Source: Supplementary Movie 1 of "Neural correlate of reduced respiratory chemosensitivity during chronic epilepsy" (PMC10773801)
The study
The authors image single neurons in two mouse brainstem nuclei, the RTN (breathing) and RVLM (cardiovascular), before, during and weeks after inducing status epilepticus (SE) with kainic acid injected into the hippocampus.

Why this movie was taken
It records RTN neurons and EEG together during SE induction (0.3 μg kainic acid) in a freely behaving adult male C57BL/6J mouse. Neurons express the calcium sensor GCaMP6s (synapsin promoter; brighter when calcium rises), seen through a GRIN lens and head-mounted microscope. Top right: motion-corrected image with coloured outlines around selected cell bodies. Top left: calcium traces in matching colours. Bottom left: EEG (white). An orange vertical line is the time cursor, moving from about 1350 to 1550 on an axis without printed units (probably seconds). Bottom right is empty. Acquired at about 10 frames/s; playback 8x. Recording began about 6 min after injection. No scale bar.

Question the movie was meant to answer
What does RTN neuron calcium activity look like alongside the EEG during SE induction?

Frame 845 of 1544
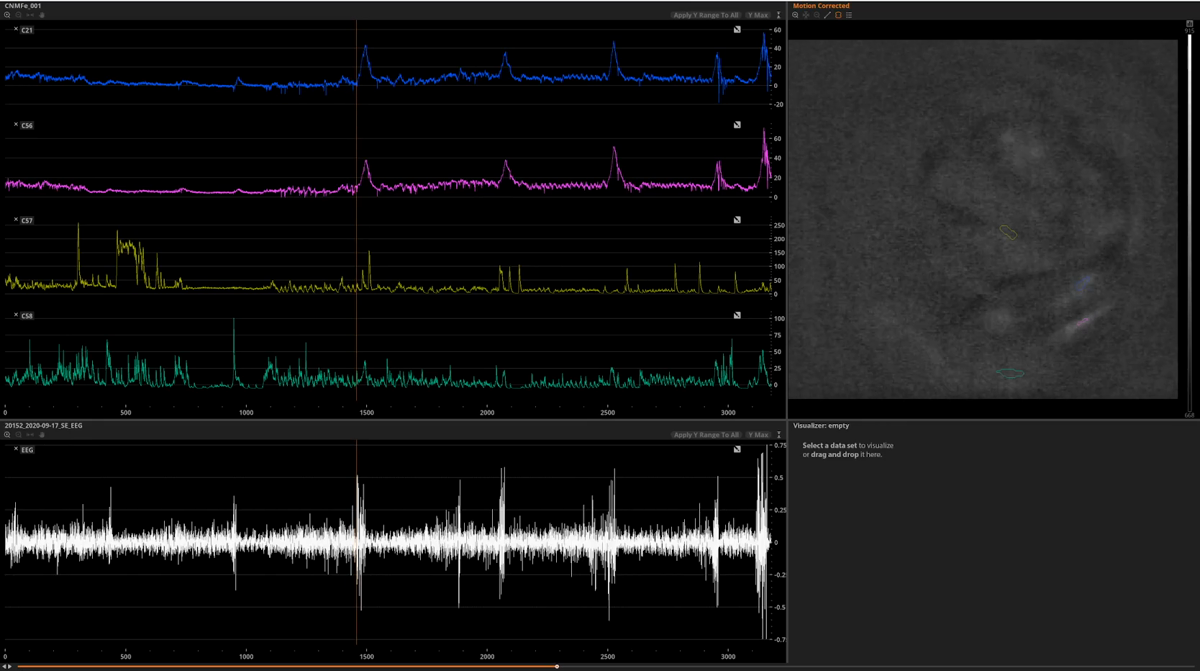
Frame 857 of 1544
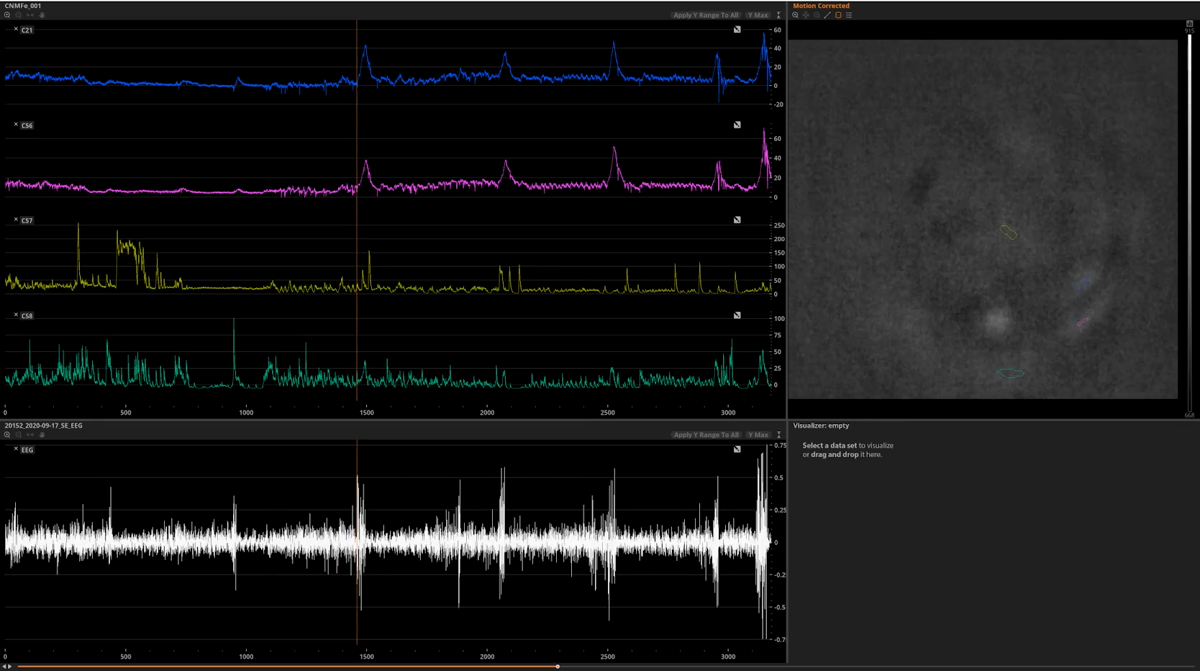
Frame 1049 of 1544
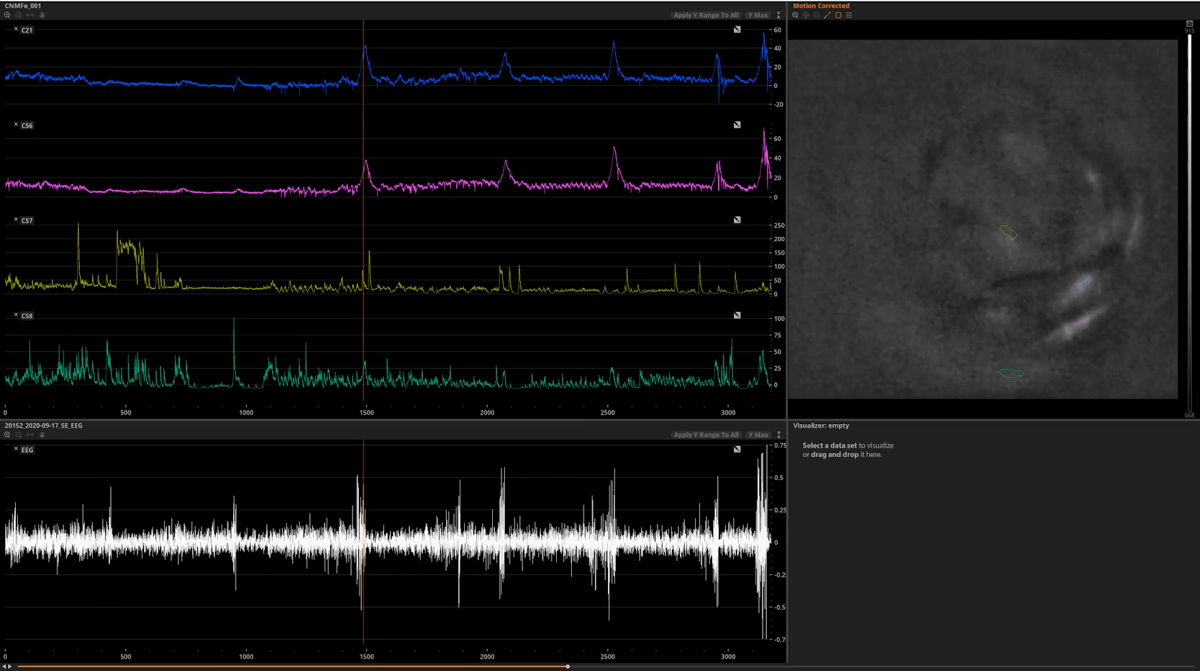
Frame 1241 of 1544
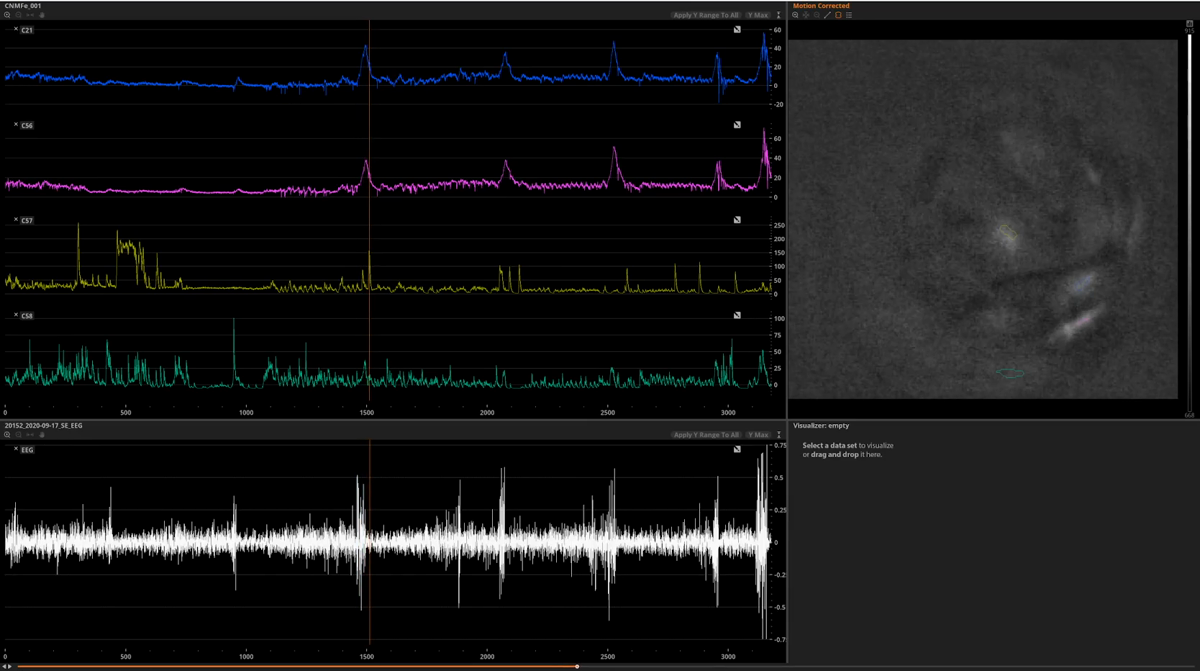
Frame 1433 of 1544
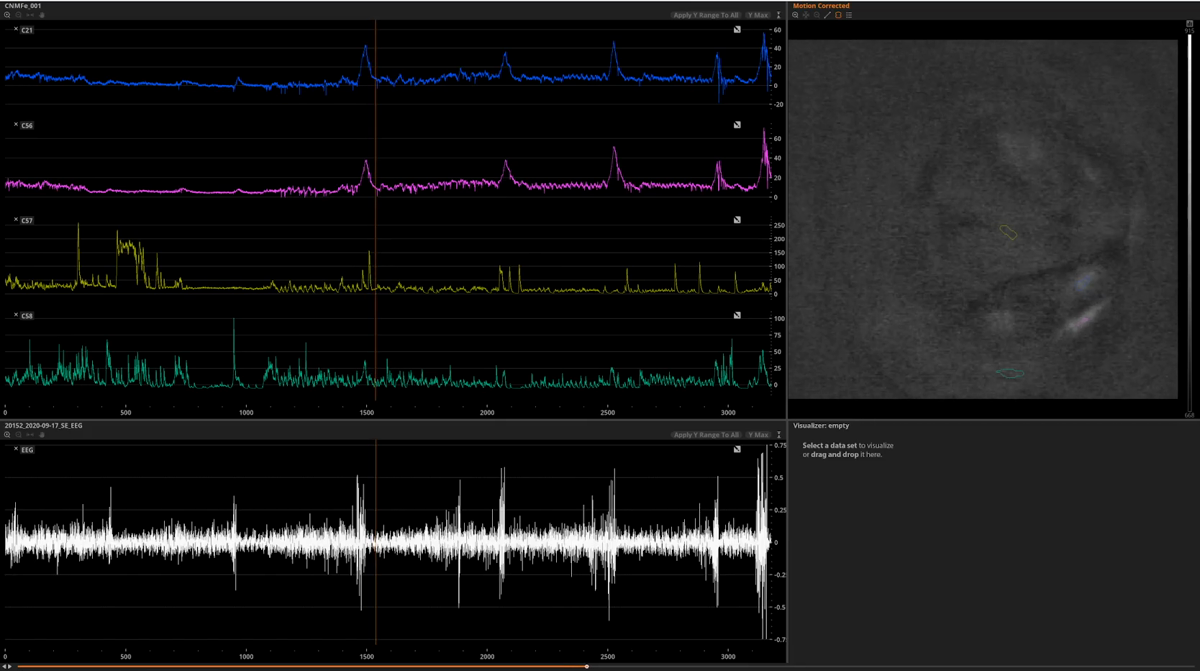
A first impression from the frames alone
Calcium in C21 and C56 builds through the discharge, peaks as it ends and takes tens of units to subside. Seen: after the tissue returns to the vessel-sharp depth, both cells keep brightening through frames 922-1098, are brightest near frames 1098-1142 (about 1495) as the large EEG deflections stop, and are still clearly bright at frames 1229-1241, when EEG amplitude is low. Established: GCaMP6s decays over about a second in cortex, so indicator kinetics alone should not give this tail if axis units are seconds. Inference: firing outlasts the cortical discharge. Possible causes are CO2/H+ accumulation after disturbed breathing, arousal or neuromodulator release, slow calcium clearance, or a brainstem discharge the EEG misses. A drive that integrates over the seizure would explain the late peak better than following each EEG spike.

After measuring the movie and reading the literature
Brainstem cell calcium outlasts a seizure burst
In one mouse, two brainstem cells brightened slowly in all five long EEG seizure bursts of one recording, peaking at the end of the burst in three, and took tens of seconds to fade; the authors' own figure already plots this.

The retrotrapezoid nucleus helps match breathing to blood CO2, so whether its cells stay active after a forebrain seizure matters for post-seizure breathing failure. The first reader saw two cells, C21 and C56, brighten through an EEG burst, peak as it ended and fade slowly.

What cannot be tested comes first. The movie has no record of firing, breathing, CO2 or local potential, no calcium-insensitive channel and no unfiltered background. The cause is therefore open.

The observation holds for the event named. Axis units are seconds. C21 climbs from about 72 to 113 grey levels, peaks at 1493 s as the large EEG deflections stop, loses half its rise in 11 s and keeps a fifth at 25 s; C56 peaks with it. Depth change leaves most of the rise unexplained. Neighbour C57 fires 15 s later and halves in 3 s.

Across the recording, both cells rise in 5 of 5 EEG bursts lasting 20 s or more, and in 0 of 6 briefer bursts by more than 8 units. The peak falls within 4 s of burst end in only 3 of 5. In the fourth it comes 8 s early, and in the fifth calcium falls while the EEG is near its largest. One small event peaks 12-17 s late. A 20 s leaky integrator of the EEG fits far better than chance or a 2 s one, but those exceptions show it is not exact.

The interpretation is partly supported. Build-up over the burst is seen. Firing that outlasts the discharge is not: the decline begins at or before the end of every long burst, and slow calcium clearance explains it about as well. The raw C56 signal fades more slowly than its extracted trace, unexplained, and all four co-brightening structures lie at one lens edge, so a shared optical or vascular part remains possible.

None of the 3 other movies clearly repeats the pattern among its four displayed cells; 1 of 10 traces in Fig 2C does. The claim covers two cells in one mouse.

The paper already has it. Fig 2A enlarges this event, with slow humps peaking near the end of the burst and fading over flat EEG, and the text says aberrant activity occurs 'during and following' the seizure. Supplementary Fig 3 could not be opened. The group's 2022 paper had reported 'slower sustained changes' in these neurons during kainate seizures under anaesthesia. Only the timing numbers are new, so I score it low.

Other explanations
1. Slow calcium or indicator clearance after load, no extra firing: about 0.4. For: decline begins at or before burst end. Against: C57 halves in 3.2 s in the same field; C241 (movie 4) falls to 25% in 7-13 s in the 7 of 10 transients that were measured. Both are different cells, perhaps with smaller loads.
2. Continued or winding-down firing (CO2/H+, arousal, neuromodulator, local discharge): about 0.35, untested. For: RTN is chemosensitive; the small 946 event peaks 12-17 s after the burst. Against a pure post-seizure CO2 drive: in 5 of 5 long bursts the peak is within 4 s of burst end or earlier.
3. Focus, tilt or posture: about 0.12. For: all four co-brightening structures lie at the right edge and depth shifts occur near 1440-1457. Against: a check. Untested in the other 4 long bursts.
4. Shared out-of-focus light or haemodynamics: about 0.1. For: C21, upper cell and rim correlate at 0.95-0.96 (C56 only 0.40-0.52) after 1458; dark areas near the vessel dip as the cells rise, a filter surround or a vessel change.
5. Spreading depolarisation: about 0.03. The four structures peak within about 3 s (image updates every 1.6 s) and C57 is active 15 s later.

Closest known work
Nearest: PMC10773801 (source; opened, passages): plots this event and says activity continues after the seizure. Left as new: only the numbers (decay time, 3 of 5 alignment, contrast with C57).
PMC9643001 (opened, passages): same group; RTN GCaMP6s in anaesthetised mice with kainate seizures shows fast transients and 'slower sustained changes' correlated with breathing. Differs: anaesthesia, intraperitoneal kainate, no alignment to cortical burst end.
PMC8265946 (opened, passages): dorsal raphe serotonin photometry rises in hippocampal seizures; other nucleus, population signal.
PMC6418290 (opened, passages): hippocampal photometry after kainate; about 85 s rises at or after seizure end, called spreading-depression-like; forebrain.
PMC7566700 (opened, passages): post-seizure astrocyte and vascular muscle calcium; not neurons.

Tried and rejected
Depth as full cause (index event only). Residual shift. Cursor-image mismatch: C57 peaks at 1508 in the image, 1510 in the trace. Axis not seconds. Spreading wave. Chance EEG-calcium alignment: 0 of 500 shifts reach the observed r. My earlier statement that about 5 EEG events repeat the burst-end peak was too wide: it is 3 of 5 long bursts. Display artefacts excluded: icon near 3025-3045, tick at 1000, axis edge after 3170. Out-of-memory run. First C241 fit read interface graphics; 3 of 10 refits failed and are unused. Literature searches found no closer paper than those listed.

